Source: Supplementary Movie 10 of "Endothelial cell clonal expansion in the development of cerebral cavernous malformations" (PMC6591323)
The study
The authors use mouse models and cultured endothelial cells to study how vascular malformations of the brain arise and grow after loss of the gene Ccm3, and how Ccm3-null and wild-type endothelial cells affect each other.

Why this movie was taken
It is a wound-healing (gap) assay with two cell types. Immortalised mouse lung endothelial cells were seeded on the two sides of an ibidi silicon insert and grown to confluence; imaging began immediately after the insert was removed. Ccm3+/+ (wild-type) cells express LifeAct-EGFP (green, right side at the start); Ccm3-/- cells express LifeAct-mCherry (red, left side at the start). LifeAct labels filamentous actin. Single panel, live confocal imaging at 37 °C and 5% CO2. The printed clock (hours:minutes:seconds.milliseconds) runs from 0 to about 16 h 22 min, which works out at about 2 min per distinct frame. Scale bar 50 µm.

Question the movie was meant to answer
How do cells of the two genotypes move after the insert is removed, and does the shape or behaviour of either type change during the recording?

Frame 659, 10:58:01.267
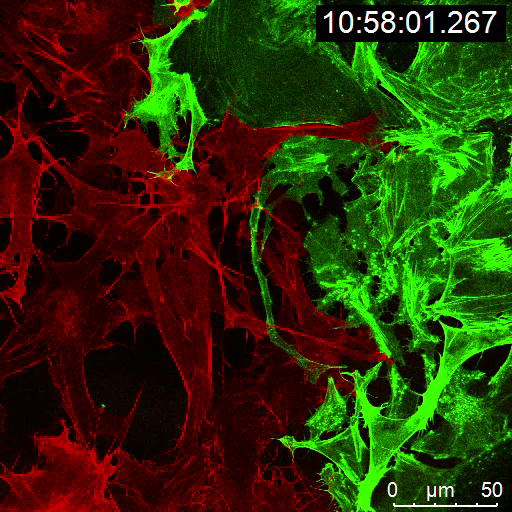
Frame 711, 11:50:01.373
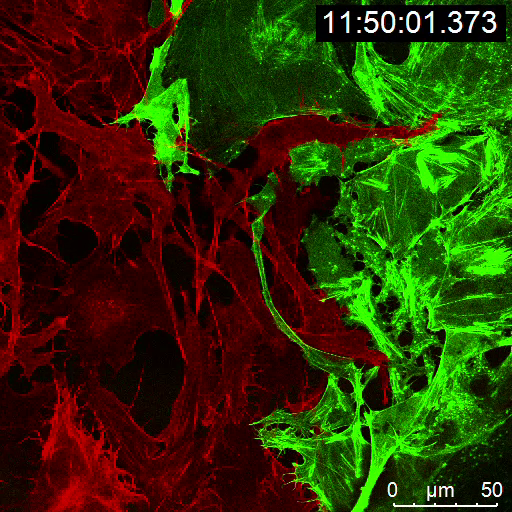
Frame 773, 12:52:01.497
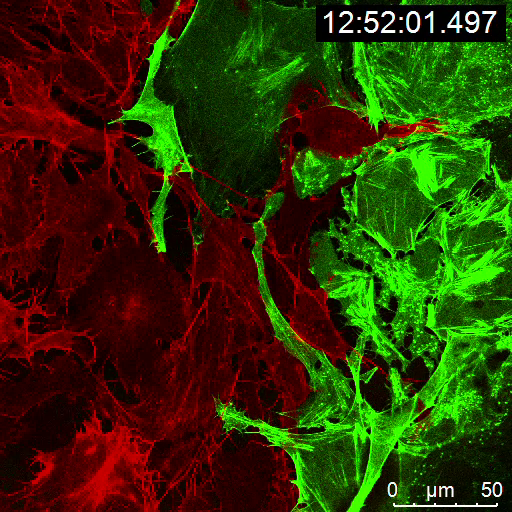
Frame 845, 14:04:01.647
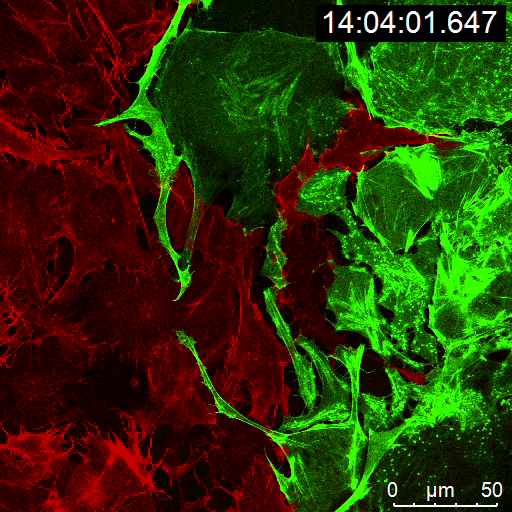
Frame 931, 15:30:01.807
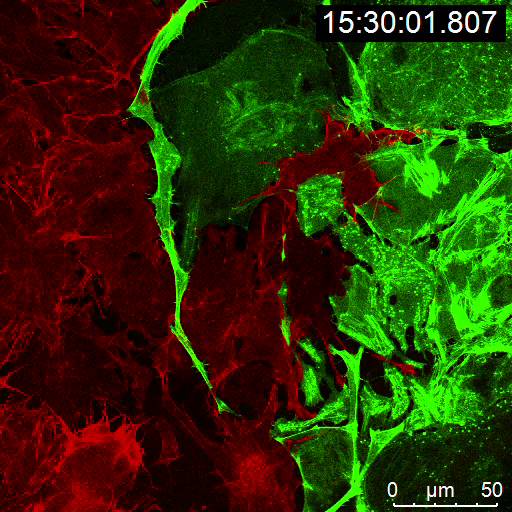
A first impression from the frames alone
One wild-type cell appears to split into a compact, cap-bearing body and a long-lived motile strip that may be an anucleate cytoplast. Seen: the fan cell is roughly 85 x 50 µm at 06:32. Its holes merge by 10:58 and the strip appears separate by 11:50. The fibre-rich patch then persists to the end as a squarish body about 20-30 µm across with dense parallel LifeAct fibres. For about 2-3 h after apparent separation the strip widens, spreads a foot and splits into prongs. It then breaks into a row of specks between null cells (14:56-15:52). Established: cytoplasm without a nucleus can keep lamellipodial motility for hours. Inference: the cell sheds most of its lamella as an autonomous fragment while the probably nucleus-bearing part survives. That would be a way to lose endothelial coverage without cell death. The row of specks could be retraction debris or uptake by null cells. No nuclear marker shows which piece holds the nucleus, and the strip could be a separate cell or stay joined by unseen membrane.

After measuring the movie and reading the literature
Wild-type cell loses a strip at mutant border
In one normal endothelial cell bordering mutant cells, a long arm lost its visible connection to the cell body while gaining one to neighbouring normal cells and later shrank to specks, so the film does not show that it crawled on its own for hours.

Three tests this claim needs could not be met: no nuclear marker shows which part is anucleate, no membrane marker or z-stack proves separation, and Movie 11 gave no usable WT-WT control. What follows concerns one fan-shaped wild-type cell in one movie.

At about 6:45-7:55 this leader pushes an arm between its wild-type neighbour and the Ccm3-null cells. The arm is clearly part of that cell. Later the sheet between arm and body opens into holes. The link between them, scored as the highest green threshold at which they still touch, is 44-90 until 11:36 and falls to background by 11:52, staying there for over an hour while a null cell fills the gap. Red does not leak into green. The first reader's separation is therefore there, and correctly timed, as far as actin in one plane shows. The body keeps its fibre patch to the end, which resembles the perinuclear actin cap known in endothelial cells; that it marks the nucleus is inference.

The autonomous motile strip is not supported. The foot spread while the arm was still attached. As the upper link fell, the foot's link to wild-type material below rose from 30-46 to 64-90, then 104-134. Abutting wild-type cells score 32-64 and continuous cytoplasm 60-92. The later widening and prongs thus include neighbouring material. Overlap, adhesion and fusion look alike here, and no bright overlapping border was scored, so hand-over is a reading rather than a proof. The strip's small spikes and bulge at 13:36-14:28 came while it was still linked below. Once the middle remnant was free, it fell from 77 to 15 µm² in 40 min. Debris and uptake by null cells cannot be separated.

Some measurements go the other way. Attached and abutting scores overlap, and the body link dipped to 44 before recovering. A second wild-type arm tip, cut off and visibly free from 9:08 to 9:38, kept its area (445-478 µm², 6 of 6 samples) and changed its edge. Short-lived autonomy of a cut piece is thus possible; hours of it are not shown.

The paper prints these frames in Supplementary Fig. 8b and, in the passages read, does not comment on fragmentation. The nearest paper opened shows worm leader cells breaking into nucleate and enucleate parts when Rac signalling is lost. What remains is an unremarked, single-movie case of a known kind. Nuclear and membrane markers, and photobleaching across the foot, would settle it.

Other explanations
1. Autonomous anucleate cytoplast, motile for hours (first reader): about 12%. For: the upper strip makes small spikes and a bulge at 817-869; the J tip kept its area and changed its edge during its 30 free minutes. Against: at 817-869 the strip was still linked to the lower sheet (middle-lower 68-124, top-middle 64-132 until 861), and after 937 the freed remnant shrank from 77 to 15 µm².
2. Body and strip stay joined by thin, actin-poor or out-of-plane membrane: about 15%. For: one confocal plane, actin label only. Against: green at background for about 75 min with a red cell in the gap.
3. The strip is a separate nucleated cell: about 3%. Against: continuous with the fan cell from its first appearance, no fibre patch, very narrow.
4. True fusion of strip and neighbour: about 5%. For: no visible border at 725-773. Against: overlapping stress fibres would look the same; no bright-border control.
Fate of specks, a separate question: debris/retraction and uptake by null cells cannot be told apart.

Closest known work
Nearest: PMC10723291 (opened). In C. elegans, loss of Rac-pathway genes makes a migrating leader cell break into a nucleate cell and an enucleate patch (nuclear marker in only one part, 19 of 19). Same: a leader cell splits without division. Differs: worm mutant in vivo, nucleus marked, patch persists and leads growth; here a wild-type endothelial cell in culture, no nuclear marker, remnant shrinks. What is left as new: only the cell type and setting, and a possible hand-over of the arm to neighbours.
PMC7500557 (opened): enucleated cells keep their mechanics; cites that flat-surface migration does not need the nucleus.
PMC4552846 (opened): cut Dictyostelium and leukocytes; anucleate parts bleb rather than migrate normally.
PMC3344930 (opened): perinuclear actin cap in endothelial cells.
PMC9166869 (opened at keyword passages): CCM3-null overgrowth in co-culture; passages seen do not describe wild-type fragmentation.
PMC7733495 (abstract only): migrating MDA-MB-231 cells lose membrane fragments and reseal.

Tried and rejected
Movie 11 count of isolated green pieces: 5-10 per frame in WT-WT, 12-19 in WT-null, but total area is larger in WT-WT (788-1012 against 341-596 µm²); pieces of a thresholded sheet dominate, so not a control. Strip area before 807 read zero and before 897 is unreliable because the mask excluded the strip when it touched the right-hand mass; at 897-927 the crop cuts the lower link. Connection controls failed in 2 of 9 (border) and 3 of 9 (within-cell) frames through seed placement. The J tip could not be segmented after re-contact. Red-to-green crosstalk excluded; green saturation 0.4-4% of pixels, so intensity is not used as protein amount. Missing even frames broke one montage, rerun. Literature searches for spontaneous motile endothelial fragments found no match. Not run: link score at other bright WT-WT borders.

